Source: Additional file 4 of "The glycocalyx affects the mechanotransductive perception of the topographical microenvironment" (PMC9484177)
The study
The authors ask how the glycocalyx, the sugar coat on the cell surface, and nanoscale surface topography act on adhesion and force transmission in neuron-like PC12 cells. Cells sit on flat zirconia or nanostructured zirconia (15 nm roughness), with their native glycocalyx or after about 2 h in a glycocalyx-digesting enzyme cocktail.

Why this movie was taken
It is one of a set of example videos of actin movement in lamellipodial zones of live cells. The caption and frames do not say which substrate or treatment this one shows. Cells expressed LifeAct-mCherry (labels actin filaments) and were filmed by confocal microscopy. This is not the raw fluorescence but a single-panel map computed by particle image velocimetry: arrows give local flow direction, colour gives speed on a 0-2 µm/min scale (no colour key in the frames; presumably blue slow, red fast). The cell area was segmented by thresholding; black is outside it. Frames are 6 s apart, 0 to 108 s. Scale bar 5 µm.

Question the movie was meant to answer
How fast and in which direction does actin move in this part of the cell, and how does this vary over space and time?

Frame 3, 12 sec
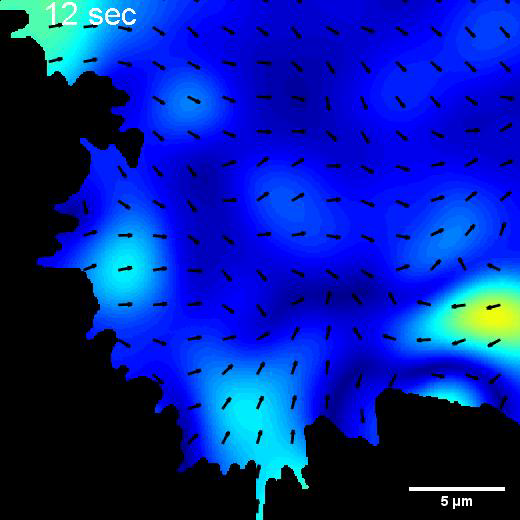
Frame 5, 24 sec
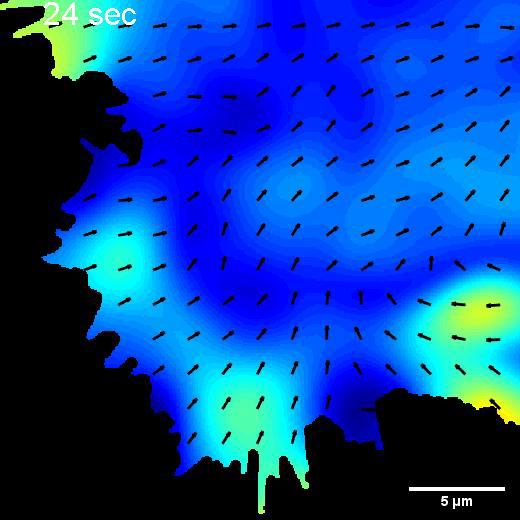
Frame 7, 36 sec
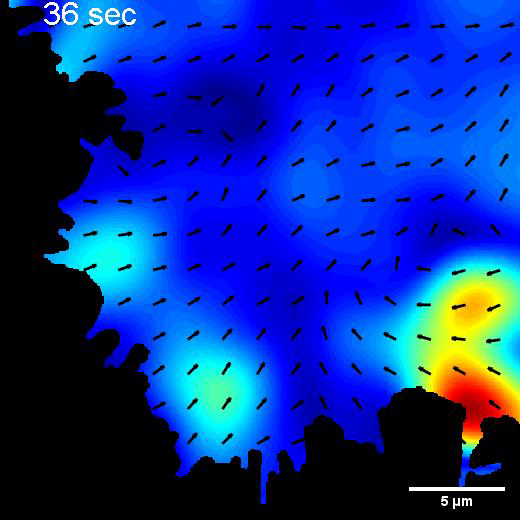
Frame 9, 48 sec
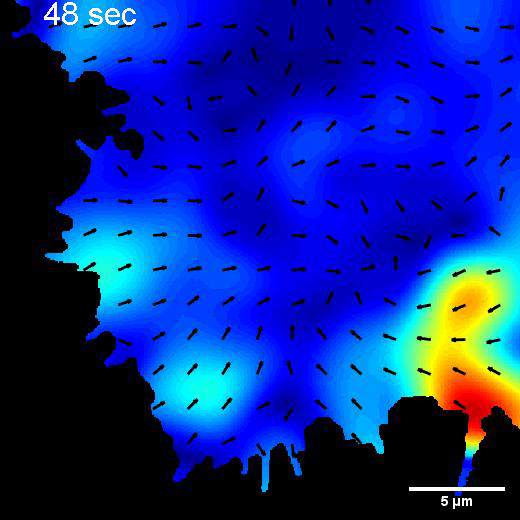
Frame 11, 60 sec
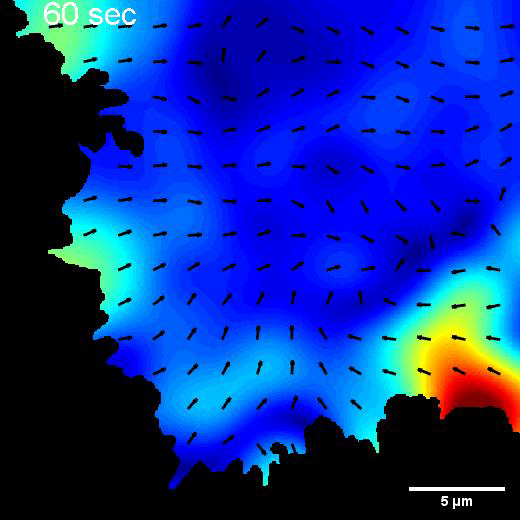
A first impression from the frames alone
A short piece of rim switches between slow and flowing in alternation with the lobe. Seen: the pocket is nearly still at about 18-30 s while the lobe flows strongly. It flows inward and toward the lobe at roughly 0.5-0.7 µm/min at about 42-60 s as the lobe weakens, then is slow again from about 72 s as the lobe recovers. At 48-60 s the interior heads mostly the other way (away from the left edge, partly toward the lower margin), so a common drift would oppose the pocket's gain. The notes treat this rim as a fixed slow gap for much of the movie. Inference: neighbouring rim segments may alternate between clutched and slipping states, or compete for actin assembly or tension. The pocket may also be loaded and dragged by the fast zone until its adhesions hold again. Only about one and a half cycles are visible.

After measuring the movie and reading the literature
One brief flow pulse, not rim switching
In one cell, a small stretch of edge shows a single half-minute burst of inward actin movement while the neighbouring lobe slows; the burst starts as that edge turns from advancing to pulling back, so ordinary local protrusion and retraction may explain it, and taking turns is not shown.

The evidence is one inward pulse, in one pocket and lobe, in one of four movies. The tests that would show a cause (raw LifeAct frames, adhesion images, a longer record) could not be run, and repetition in the three other movies came out negative.

The movie is a smoothed flow map of the edge of a PC12 cell. Figure 5B identifies it as flat zirconia with the native glycocalyx. The first reader saw a pocket of rim, between a lobe and a fast zone, that seemed to switch between still and flowing in alternation with the lobe.

The core of that is in the pixels. Pocket speed is 0.05 µm/min at 18-24 s, rises to 0.65 at 54 s and is back to 0.08 at 84 s. The lobe falls from 0.71 to 0.42 and recovers to 0.80. From frame 4 on, r is -0.88.

Two things weaken "alternation". First, in frames 1-2 the pocket moves outward, along with much of the field, so its early stillness is partly a change of direction. With signs kept and interior motion subtracted, r is -0.56 on 12 frames. Second, the map was convolved over 30 s and 5 µm, and the pulse is above half height for only five frames. Independent smoothed signals reach -0.88 in 0.2-2.6% of trials, and the pair was picked by eye. In this movie 2.4% of comparable rim pairs reach it; none of 3,205 elsewhere.

A plainer reading fits the pocket edge. It advances about 0.35 µm until 42 s and withdraws about 0.5 µm by 84 s; the pulse starts around that reversal, and at 42-60 s flow and withdrawal are nearly equal. The lobe edge advances at over 1 µm/min when lobe flow is lowest. Against this, pocket withdrawal peaks 18 s after the flow and then outruns it, lobe signed flow does not follow its edge (r 0.10), and retraction-flow coupling is absent or weak in the other three movies. Retraction as the cause is therefore inferred, at about 50%. The fast zone may also pull on the pocket, but not as a simple halo, since the pocket slows while the zone is at its maximum.

The paper compares average flow speeds; no passage found treats this. The nearest known result is the 86 s protrusion-retraction cycle of DRG growth cones; flow changes at adhesions and micron-scale edge heterogeneity are also known. What remains is a single example of antiphase neighbours. Clutch switching or competition is a guess.

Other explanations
1. Chance antiphase of two independent, heavily smoothed signals, for the lobe part of the claim: cannot be excluded, about 50%, compatible with the best explanation. FOR: smoothed-noise surrogates give r < -0.88 in 2.0-2.6% or 0.2% with a speed-type null; 2.4% of similar pairs in the same movie reach it, and the pair was picked after viewing; at least one of 10 partners reaches -0.79 in 11% of trials. AGAINST: the speed-type null at -0.88 is only 0.2%; 52 strong antiphase window pairs here against 3-9 elsewhere, although overlapping windows inflate that count.
2. Drag or spread from the fast lower right zone, as a contributor: about 25%. FOR: the inner pocket strip follows the fast zone (r 0.70, frames 3-19); the fast zone rises at 24-36 s, before the pocket; the 0.4 µm/min contour at y=380 moves from x=406 to 330 or less between 24 and 54 s, and pocket arrows point away from the zone. AGAINST: the pocket falls from 0.44 to 0.16 while the fast zone is at its peak of 1.92-1.95 (66-78 s), r only 0.32-0.34, so it is not a simple halo.
3. Whole-field drift: unlikely as sole cause after frame 3 (10%). FOR: frames 1-2 show a common downward motion (interior v -0.38, -0.18), and subtraction weakens the signed r from -0.73 to -0.56. AGAINST: antiphase remains, and interior motion at 42-60 s is rightward, opposite to the pocket.
4. Clutch switching or competition between neighbours (first reader): 7%. No adhesion marker, one pulse, no repeat in 3 other movies.
5. Loss of texture or dimming in a thin strip with few vectors: 15%. Untestable without raw fluorescence.

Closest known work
Nearest, PMC4713067 (opened, passages): DRG growth cone lamellipodia cycle between protrusion and retraction with a control period of 86.5 s, measured with retrograde flow from kymographs. Same: neuronal lamellipodia and a similar time scale. Different: no comparison of adjacent segments in the passages read. Left as new: only one example of antiphase flow speed in two neighbouring edge segments of one PC12 cell.
PMC2535565 (opened, passages): fast-to-slow actin flow transition where nascent adhesions form; cycles of lamellipodial protrusion and temporary retraction. Same: adhesion-linked fast and slow flow at one edge. Different: radial zones, adhesions imaged.
PMC4766498 (opened, passages): in fibroblasts, edge stalling and retraction are attributed to the balance of lamellipodial polymerisation and retrograde flow. Same: edge motion tied to flow. Different: drug and growth factor pulses.
PMC5923236 (opened, passages): micron-scale, minute-scale heterogeneity of protrusion, including periodic segments; similarity of the periodic clusters falls within 2 µm. Same: neighbouring edge pieces behave differently. Different: edge velocity in PtK1 cells, not flow.
PMC3914813 (not opened, abstract only): transient lamellipodia repeatedly appear and retract.

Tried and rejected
- Halo of the fast zone as sole cause: rejected, the pocket falls while the zone is at its peak.
- Drift as sole cause: rejected for frames 4-19, but it does affect frames 1-2.
- A repeated cycle: rejected, the early high speed in the pocket is outward.
- General antiphase of neighbouring rim pieces: not found, median r 0.08, 0.18, -0.09 and -0.04 in the four movies.
- General coupling of edge retraction to local flow: clear only in this movie, and not in the lobe's signed flow.
- Automatic arrowheads are ambiguous near the cell edge; the key directions were checked by eye. Arrow-centre speeds in a check are contaminated by black arrow pixels and were not used.

